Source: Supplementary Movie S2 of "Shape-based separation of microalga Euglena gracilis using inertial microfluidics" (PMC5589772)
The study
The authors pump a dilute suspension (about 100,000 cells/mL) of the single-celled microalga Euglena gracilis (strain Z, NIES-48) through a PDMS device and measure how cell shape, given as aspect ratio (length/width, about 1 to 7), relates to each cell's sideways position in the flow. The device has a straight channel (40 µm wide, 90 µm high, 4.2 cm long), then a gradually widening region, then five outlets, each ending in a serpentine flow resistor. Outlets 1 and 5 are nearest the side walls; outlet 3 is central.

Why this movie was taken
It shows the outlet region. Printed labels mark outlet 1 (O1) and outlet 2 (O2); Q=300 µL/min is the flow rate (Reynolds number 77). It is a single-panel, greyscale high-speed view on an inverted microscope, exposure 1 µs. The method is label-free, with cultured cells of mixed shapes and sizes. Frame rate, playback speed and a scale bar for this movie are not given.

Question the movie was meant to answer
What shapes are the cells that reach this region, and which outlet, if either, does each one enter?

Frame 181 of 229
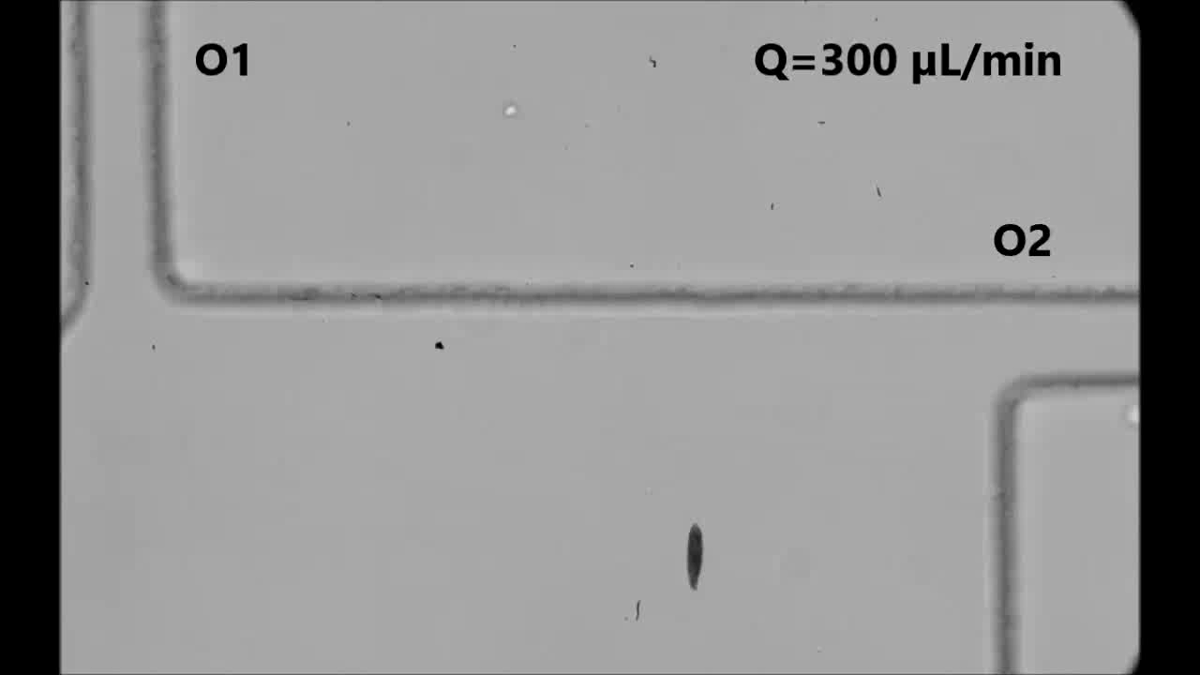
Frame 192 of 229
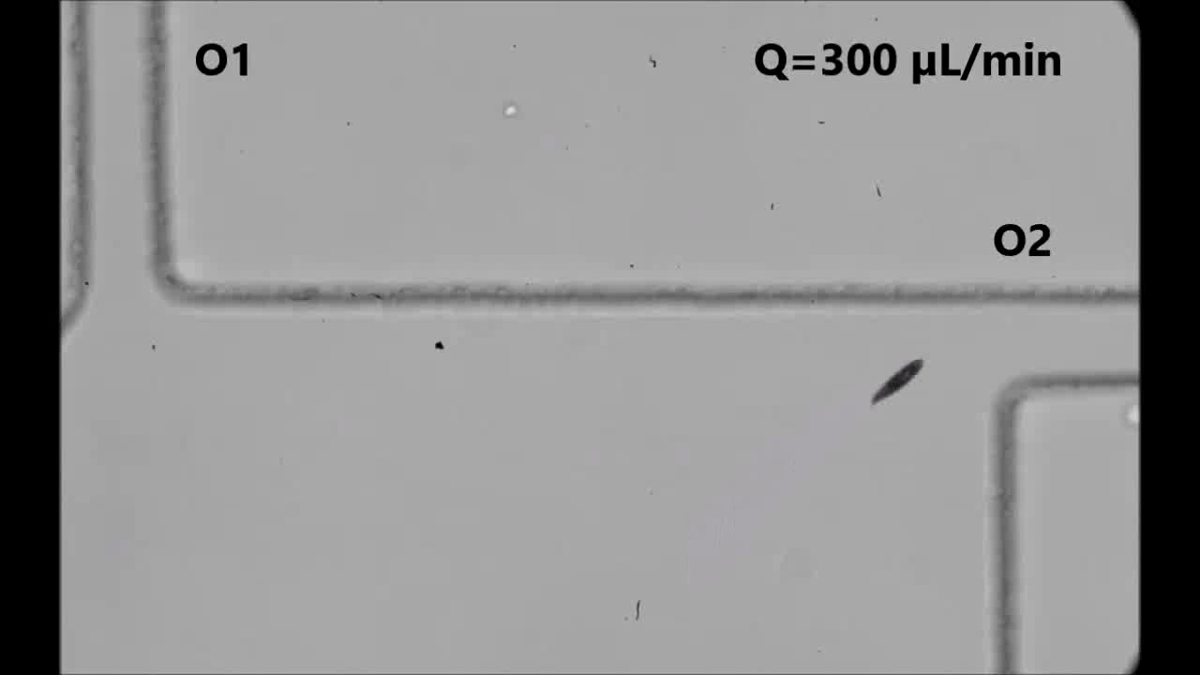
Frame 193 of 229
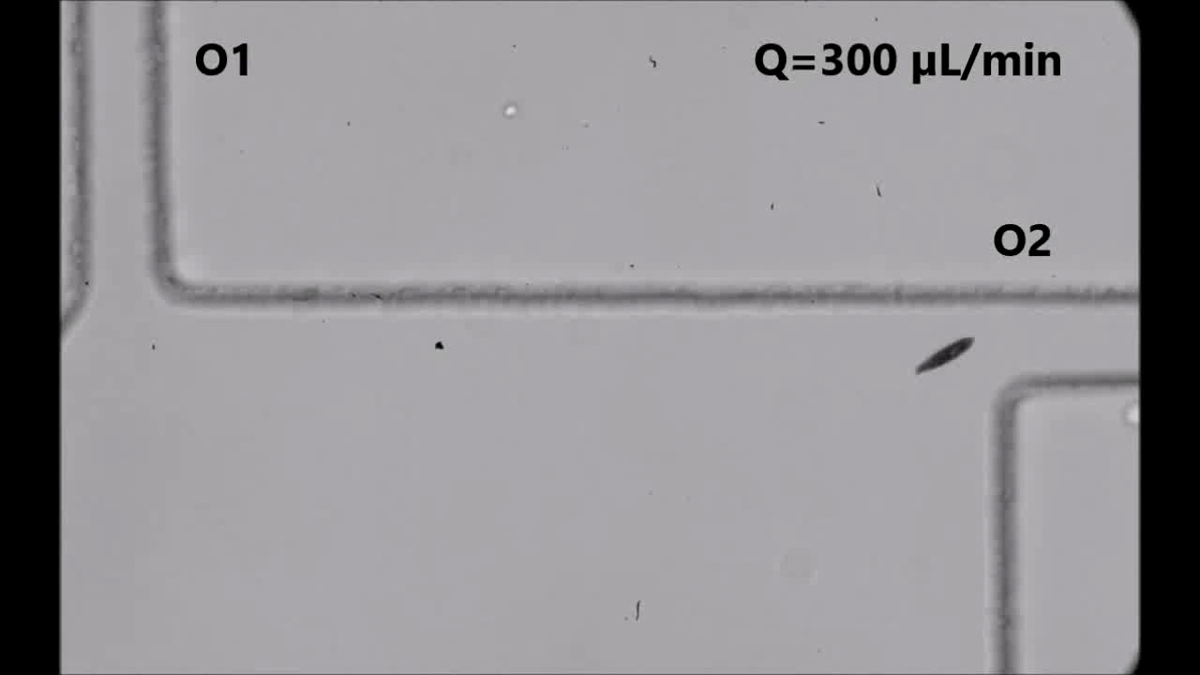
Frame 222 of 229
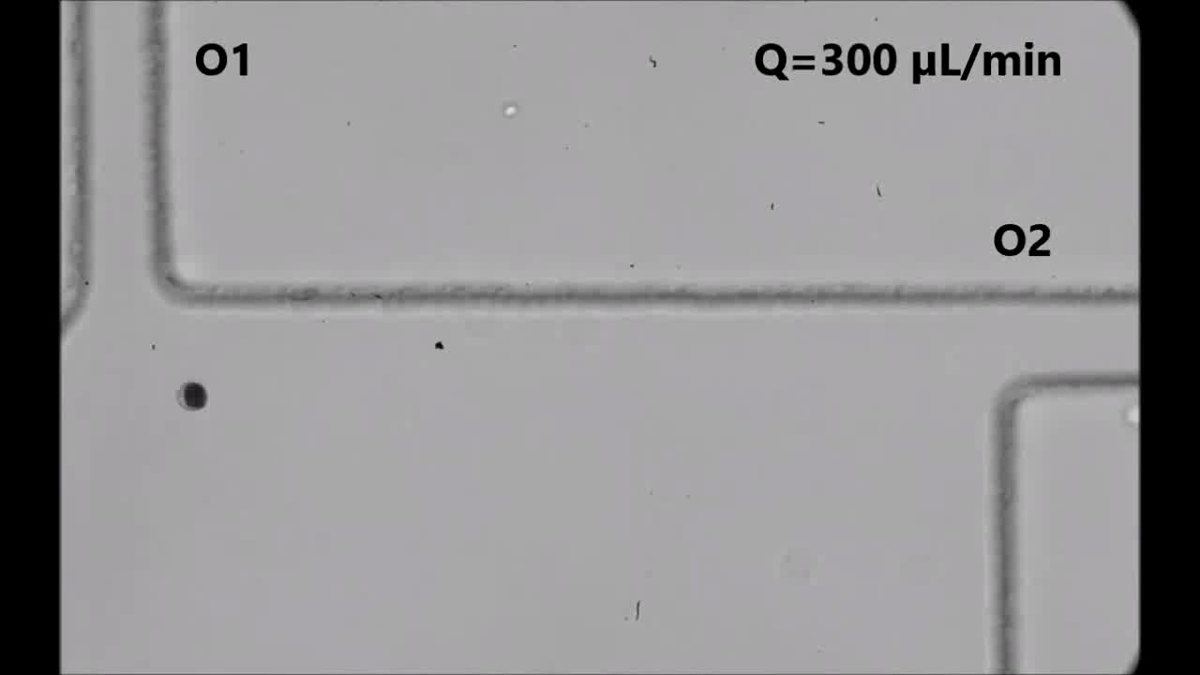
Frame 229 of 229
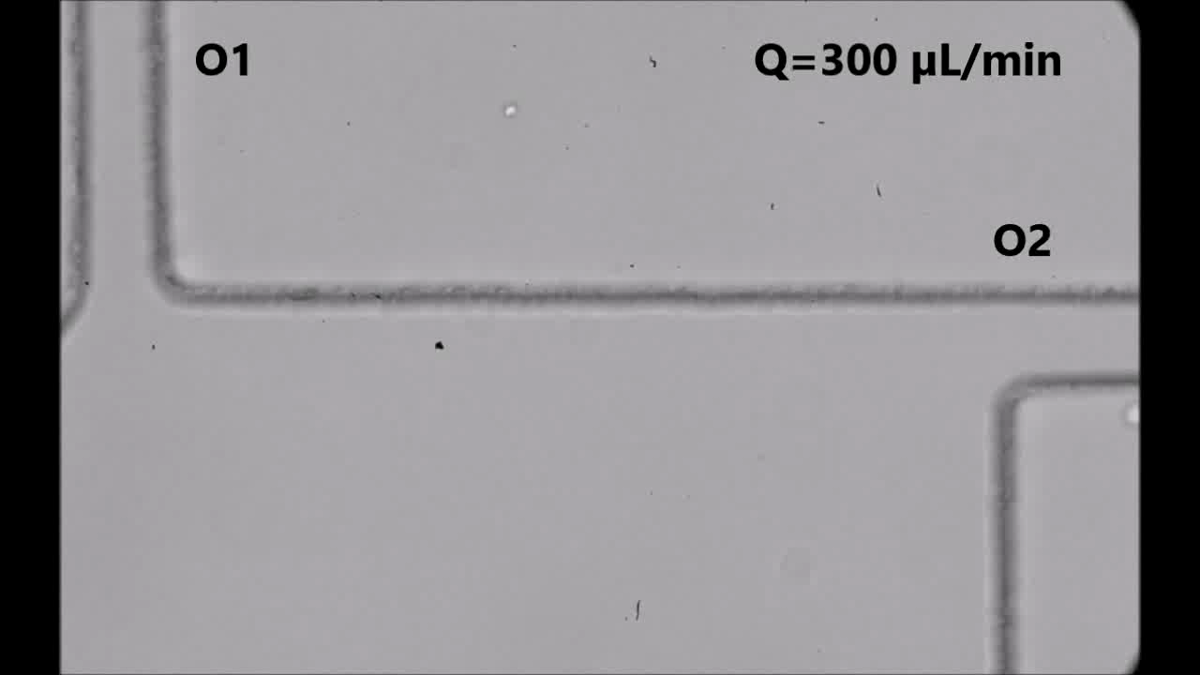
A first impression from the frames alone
Round cell with off-centre dense contents and a pale, finely textured crescent. Seen: the dark contents sit to one side of a nearly round outline. The pale rim is thickest toward the side wall and looks slightly granular, and it is absent from the otherwise similar first round cell. Known: Euglena can round up, secrete mucilage or form cysts, and damaged cells can bleb or separate their contents from the surface. Inference: this cell may be in a different physiological state (encysting, osmotically stressed, injured or blebbing), so O1 could collect several kinds of round cell. Defocus or a tilted, short cell could also give a lopsided rim.

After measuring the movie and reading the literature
A round Euglena with an off-centre dark body
In one of the five rounded Euglena cells in these movies the dark contents sit to one side of a rounder outline, leaving a pale crescent that moves with the cell, but nothing measured here shows whether that cell is injured, swollen, encysting or simply contracted.

The cause of this crescent is untested. Deciding it would take a viability dye, a wall or membrane stain and a chlorophyll image of the same cell, and the movie has none of these.

What is seen is one unusual cell: 1 of 5 rounded cells and 1 of 24 tracked cells in the three movies. It is the second round cell of the main movie, crossing in frames 207-226 into outlet 1. Its dark body, about 25.6 by 21 pixels, lies 2.3-2.8 pixels off the centre of an outline of about 32 by 30.5 pixels in all sixteen frames 209-224; the first round cell's offset is 0.1-0.3 pixels in frames 124-152. The pale zone reaches 9.7 pixels, about 4.5 micrometres, across about half the circumference, with a thin rim.

It belongs to the cell. In open view its direction shifts about 10 degrees one way while the path bends the other way; beside the wall it turns a further 80 degrees or so. That last part rests on three frames in which the rim is blurred. The published composite, Fig. 5c, shows what is by position, path and outlet the same cell with the same crescent. A shadow, wake or compression fault is therefore very unlikely. The first reader's granular texture is not secure.

I prefer contents packed to one side inside the cell surface (70%): a stressed, swollen or damaged cell (45%), or a healthy contracted cell with a clear end (25%). An envelope or cyst wall remains at 25%. Several measurements weaken my preference. The outline fits a circle less well than the first cell's. Parts of the far edge are slightly wide, so a thin layer all round is not excluded. The dead cells in Fig. S4 are pale all over, unlike this one, and one Movie S1 round cell has pale patches without a rim. The reported viability, 95.4% in control and 92.2% after Re 77, makes an occasional abnormal cell unsurprising but says nothing about this one.

It does not repeat: 0 of 3 rounded cells in Movie S1, while Movie S3 has none to test. The first reader's wider idea, that outlet 1 collects several kinds of round cell, cannot rest on one of two round cells.

The paper pictures the cell but describes only shape and outlet. The nearest opened work reports stress-induced spherical Euglena under phenol (PMC10455851); no crescent appears in the passages read. What is left as new is a measured description of one cell, with modest interest.

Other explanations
1. Ordinary contracted cell with a clear end seen obliquely (25%). FOR: pale tapered ends on spindle 1 and a pale tip on one plump S1 cell. AGAINST: this crescent spans about 180 deg and has a rim. Not excluded; needs focus-resolved images.
2. Cyst or mucilage envelope with the cell lying to one side (25%). FOR: sharp rim, eccentric ovoid core, slightly wide far-side edges at 20-30 and 330-340 deg. AGAINST: at 280-320 deg the far edge is as sharp as in the first cell; a layer thinner than about 1 px (0.5 um) would be missed. Needs a wall stain.
3. Stuck pale object or late division stage (about 3%). AGAINST: near-circular common outline. FOR: the outline fits a circle less well than cell 1's.
4. Optical shadow, uneven light or defocus (about 1%). AGAINST: it turns with the cell, and the other round cell lacks it.
5. Motion blur, wake or compression (under 1%). AGAINST: 1 us exposure, direction not tied to travel, visible in Fig. 5c.

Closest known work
Nearest opened: PMC10455851 (passages; figures not viewed): phenol turns E. gracilis into non-motile spherical cells, 87-96% maximum after 24 h at several doses. Same: rounding as a stress state. Differs: chemical stress, no off-centre clear crescent in the passages read.
PMC5589772 (source): same cell pictured, crescent not mentioned.
PMC8636990 (passages): cites rounded cells under stress, finds none itself in 150 mM salt.
PMC11524907 (passages): spherical cells under 2% in all groups; says stress rounds cells.
PMC5112898 (passages): whole-cell opacity differs with nitrogen supply; no one-sided clearing.
PMC8329484 (passages): only notes cadmium-linked shape change.
LEFT AS NEW: only the measured off-centre core and crescent in one pictured cell. Ten searches gave no matching description, but they returned little on Euglena cysts, and older cyst literature was not reachable, so absence is weak evidence.

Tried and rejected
Optical shadow, blur, wake and compression: rejected. Protruding bleb with its own curvature: not supported by the circle fit, though the fit is looser than for cell 1. Thick concentric capsule: not supported, thin one not excluded. Repeat in S1 and S3: 0 of 16 tracks. Optical density against S1 cells: dropped as evidence, because the S1 cells are imaged larger and paler overall. Granularity: undecided.

